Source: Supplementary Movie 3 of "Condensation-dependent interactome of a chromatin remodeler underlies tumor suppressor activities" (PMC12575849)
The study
The authors examine CHD1, a human chromatin remodeler often mutated in cancers, and ask what its intrinsically disordered regions do, using purified protein in vitro and cultured cells.

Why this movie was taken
It is part of the in vitro description of the purified protein. No cells are filmed. Recombinant human CHD1 tagged with the yellow fluorescent protein Venus (shown in green), made in Sf21 insect cells, is diluted into a buffer containing the crowding agent PEG8000 and imaged in a glass-bottom dish on a confocal microscope. The methods give 300 mM NaCl for assays without DNA or nucleosomes; the exact protein concentration and salt for this movie are not stated. Green marks where CHD1–Venus is; black is the surrounding solution. Single panel, 10 frames, with a clock printed at top right running from 0 s to 45 s. The description gives the white scale bar as 10 nm, which is probably a unit error for a confocal image, so treat absolute size as unknown.

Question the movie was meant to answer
How do the shape and arrangement of the CHD1–Venus bodies behave over time?

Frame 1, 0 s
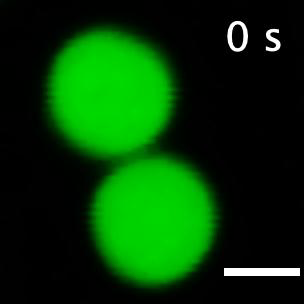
CHD1 is an ATP-driven remodeler that slides and spaces nucleosomes, with a folded chromodomain–motor–DNA-binding core flanked by long disordered regions. Here the purified CHD1–Venus has no reported DNA or nucleosomes to work on, so what is on display is how the protein associates with itself. In other proteins, disordered segments rich in charged or sticky residues make many weak, short-lived contacts, and above a threshold concentration the protein separates into a dense phase and a dilute one. PEG8000 lowers that threshold by excluding volume. Which parts of CHD1 supply the contacts cannot be read from this movie.

CHD1–Venus has already condensed: two bodies of nearly equal size hold nearly all the signal, fairly evenly, while the surrounding solution is almost empty. Their round outlines suggest that surface tension has minimised their area, as in a liquid, though a droplet that has since hardened could look the same. The two condensates lie against each other, each still round, and the signal between them is about half that of their interiors. That may be a protein bridge starting to form, but optical blur from two such close edges would give much of it. The test is what follows: liquid droplets should join and round up, whereas gels or solids would stick and keep their shapes.

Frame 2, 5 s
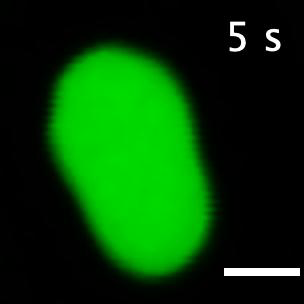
The two CHD1 condensates have coalesced within 5 s, so their protein network can break and remake its contacts quickly enough to flow. Once a bridge opens, the sharply curved neck is the costliest surface, and surface tension should drive protein into it against the viscosity of the dense phase. CHD1–Venus now fills the former gap as strongly as the rest, leaving a single elongated body with nearly straight flanks and no seam, and both far ends have drawn inward as material moved toward the middle. The joint section covers a little more area than the pair did, about 8%, so protein may also have flowed in from above or below the imaged plane, although blur at the former gap makes this figure uncertain.

This argues against hard particles, which would have stuck together and stayed as two spheres. The even signal does not prove that the two pools have mixed, since both carried the same tag. The body is still far from round, about 1.7 times as long as wide, so relaxation is unfinished; a partly gelled condensate could stall here. Whether the signal between the droplets at 0 s was a real bridge remains open, because the neck opened between frames.

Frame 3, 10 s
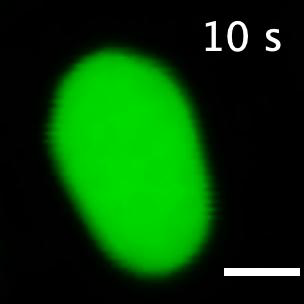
The merged CHD1–Venus condensate is still relaxing, but far more slowly than while the neck was filling. Its waist has widened slightly and one flank now bulges gently outward, while the larger end has drawn in a little; the opposite end has barely moved. That pattern fits protein still flowing from the curved ends toward the flatter middle, which reduces surface area.

Slowing is expected of a simple viscous liquid: with the sharp neck gone, the remaining differences in curvature are small, so surface tension pushes less hard. The same slowing could come from elasticity in a partly gelled network, or from the droplet gripping the glass, which might also explain the unequal movement of the two ends, as could slight drift. The body remains clearly elongated, with one flank nearly straight, so these cannot yet be separated. Continued rounding would favour liquid flow; a lasting oval would point to gelation or adhesion.

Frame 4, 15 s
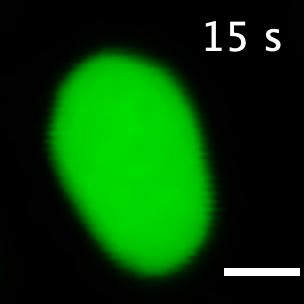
The CHD1–Venus condensate is still relaxing, though only slightly over these 5 s. Its larger end has drawn in a little further, while the flanks have barely shifted and the smaller end has hardly moved. Because this continues the direction of the last interval, slow flow driven by surface tension is more likely than a full stop, but the step is close to the limit of what the blurred edge can show.

The uneven movement is informative. In a free liquid droplet, the more sharply curved small end should have the higher internal pressure and give up material at least as readily. Its near-stillness hints that it is held by the glass, although a slight drift of the whole droplet could hide its retraction. The droplet remains egg-shaped with an even interior, so viscous slowing, adhesion and partial gelation all remain possible.

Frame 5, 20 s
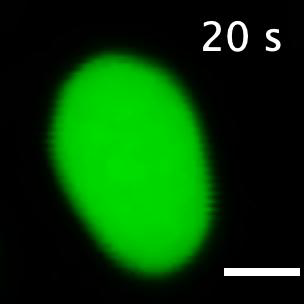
The CHD1–Venus condensate keeps relaxing at a slow creep: its larger end and the adjoining shoulder have drawn in by another small step, while the smaller end and most of the flanks stay nearly where they were. One such step could be blur, but this is the third interval in a row with the same direction, so the body has probably not set into a fixed shape. Contacts within the dense phase must still be rearranging, or yielding slowly under surface tension.

The retracting protein has to go somewhere, yet the flanks barely widen. Some may be moving out of the imaged plane, making the droplet taller, which a single optical section would miss. Loss of protein to the solution is less likely, as the interior signal is not visibly dimmer.

The persistent asymmetry still fits a smaller end held by the glass, or its retraction masked by drift; a very viscous or partly gelled interior is not excluded.

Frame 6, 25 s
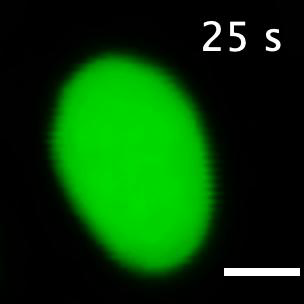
The CHD1–Venus condensate keeps creeping toward a rounder form, and the largest change is now on the flank that was already bulging, whose middle has moved outward. Surface tension pushing dense-phase protein from curved regions toward flatter ones would do this, and the body is very slightly wider. The opposite flank has edged inward, however, so part of the bulge's advance is probably a sideways shift of the whole droplet. At least some of the retracting protein may stay in the imaged plane, but the section has still shrunk by about 1%.

Both ends have drawn in by similar, very small amounts, so complete pinning of the smaller end to the glass looks less likely, though not excluded. The opposite flank remains nearly straight, so the shape is still lopsided. Uneven grip on the glass could cause this, perhaps with very slow internal flow. The interior signal stays even, giving no sign that a separate hardened region has formed.

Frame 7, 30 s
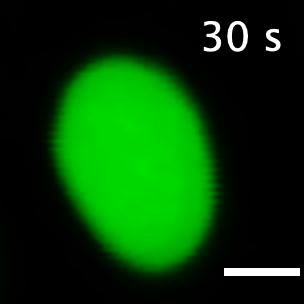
The CHD1–Venus condensate is still shortening by slow creep, and both ends now draw in, the smaller one by somewhat less than the larger. After 25 s as one body it remains clearly oval, about 1.5 times as long as wide, so the late phase is far slower than the neck filling that took under 5 s.

The sideways changes look more like movement of the droplet than flow within it. The straight flank and its adjoining shoulders have moved in, while the bulging flank has edged outward by a similar, very small amount, so the droplet has hardly widened and has probably shifted as a whole. If the body really is moving, rigid attachment along its whole base is less likely, though stage drift would look the same. The section has also lost about 2% of its area and its edge is softer than in the first frames, so some protein may be leaving the imaged plane as the droplet rounds vertically, or the focus may be changing. Viscous slowing, local adhesion and partial gelation remain unresolved.

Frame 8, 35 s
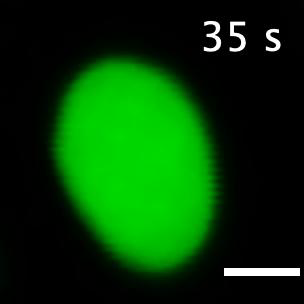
The CHD1–Venus condensate is still creeping toward a rounder form. Its larger end has drawn in by another small step, the smaller end has hardly moved, and the bulging flank is at most marginally further out. The direction matches earlier intervals, so some flow probably continues, but this step alone is close to the blur of the edge and could include drift.

The persistence of the oval is now the stronger clue. In a free, simple liquid droplet, viscosity, size and surface tension set the pace of fusion and rounding (PMC8514506). A body that filled its neck within 5 s should therefore be much rounder after 30 s more, yet it is still nearly 1.5 times as long as wide. An extra brake seems likely, such as grip on the glass or an elastic, partly gelled network. The nearly still smaller end would fit local grip here, but a slight shift of the whole droplet would look the same. The interior has dimmed by only about 1%, giving no sign that the condensate is dissolving.

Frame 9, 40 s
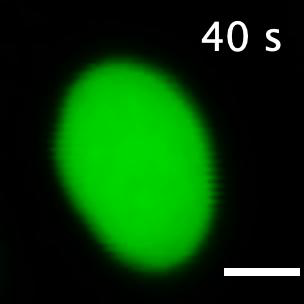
The CHD1–Venus condensate is still creeping, and its outline has drawn in at more than one place. The larger end and the shoulder beside the bulging flank retract most, but the smaller end and the bulging flank have also moved in slightly, while the straight flank holds still. Because both ends retract, rigid drift alone cannot explain this interval, and neither end looks firmly held.

The section has lost about 2% of its area and is hardly rounder than before. Dense-phase protein may be moving out of the imaged plane as the droplet grows taller, which would mean that its contacts keep yielding under surface tension. A change of focus could also pull in the edge, which has become more blurred over the movie. A fully set elastic network should have reached a fixed shape, but a slowly relaxing, partly gelled interior remains possible. If this optical section lies near the glass, it may mostly show the footprint, where adhesion would slow rounding most. The droplet's height, or recovery of bleached Venus, could separate slow interior flow from surface grip; this movie cannot.

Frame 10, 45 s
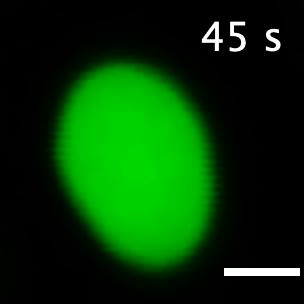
The CHD1–Venus condensate ends the movie as a single oval body, about 1.4 times as long as wide. In this interval its section shrinks from all sides: both ends draw in by similar amounts, the smaller end included, and both flanks retreat. The section loses about 4% of its area, the largest such loss in the movie, while its proportions hardly change. That is not what in-plane rounding does, since rounding would push the flanks outward. Dense-phase protein may be flowing out of the imaged plane as the droplet grows taller, but the softer edge and slightly dimmer interior fit a focus change or mild Venus bleaching as well. Loss of protein to the solution cannot be excluded by a single section.

The firm result is that two condensates fused within 5 s, so CHD1–Venus can flow and does not behave as hard particles. The oval lasting 40 s after fusion shows that rounding is strongly slowed. Glass adhesion may contribute, but a viscoelastic, partly gelled interior remains possible.

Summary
CHD1 is a nucleosome-sliding ATPase with long disordered regions. No DNA is reported in this assay: crowding by PEG8000 favours weak, short-lived contacts between CHD1–Venus molecules, probably partly in those regions, and the protein separates into dense droplets and a dilute solution. At 0 s two round condensates of nearly equal size lie against each other in nearly signal-free solution. By 5 s they have coalesced into one elongated body without a seam, about 1.7 times as long as wide, so contacts in the dense phase can break and re-form, letting surface tension pull protein into the neck. From 10 s the condensate changes slowly. Until 20 s the larger end does most of the retracting while the flanks move outward; later the smaller end draws in too, with some sideways shift of the body, and by 45 s the whole section is shrinking. At 45 s it is a shorter, still clearly oval body, about 1.4 times as long as wide. Surface tension probably still drives protein flow, but something slows it, such as grip on the glass, a partly gelled interior, or both.

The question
The movie answers it partly. The CHD1–Venus bodies start round, fuse and relax toward a rounder form, which is liquid-like behaviour. The 0 s and 5 s frames show fusion most clearly; the 10, 25 and 45 s frames show the slow shortening. Rounding is incomplete at 45 s, so the movie does not show full relaxation to a sphere. It argues strongly against hard particles, but not against a viscoelastic or partly gelled interior. Only one fusion is shown, first contact and neck opening are not captured, and the scale is uncertain, so no flow speed can be derived. It does not test whether the disordered regions drive condensation. In the paper's salt movie, some touching droplets stay separate over several frames, so contact need not bring immediate fusion; most droplets there disappear within 10 s of the 1 M NaCl step, which suggests salt-sensitive, reversible contacts, although dilution or washing could contribute.

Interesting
First, relaxation has two paces: the neck fills within 5 s, yet the oval persists for 40 s more, and its length-to-width ratio appears to level off near 1.4 instead of heading for 1. A simple viscous droplet should relax at a pace set by viscosity, size and surface tension (PMC8514506). Adhesion or a slowly yielding network could be the brake; condensate grip on glass is a known problem in such assays (PMC11145189). I am confident of the slowing, not its cause. Compare passivated glass or droplets held in optical traps, fresh and aged.

Second, the ends behave unequally: from 5 to 45 s the larger end retracts about twice as far as the smaller, which moves mostly in the later intervals. Grip of the smaller end could do this early on, but measured from the body's own centre both ends retract by similar amounts, so a slow drift would look the same. Confidence in grip is low. Fiducial beads and side-view image stacks would test this.

Third, the fused section covers about 8% more area than the two original sections at 10 s and about 4% less at 45 s. Two free spheres cut through their centres and merging into one would lose about a fifth, and an oval of the final shape about a tenth. The condensate may be flattened on the glass, or the first section may have missed the widest plane; the later shrinkage could be growth in height. Confidence is low, because the edge blurs progressively, as a focus change would cause. Volume imaging through fusion, with differently labelled droplets, would test flattening and mixing together.

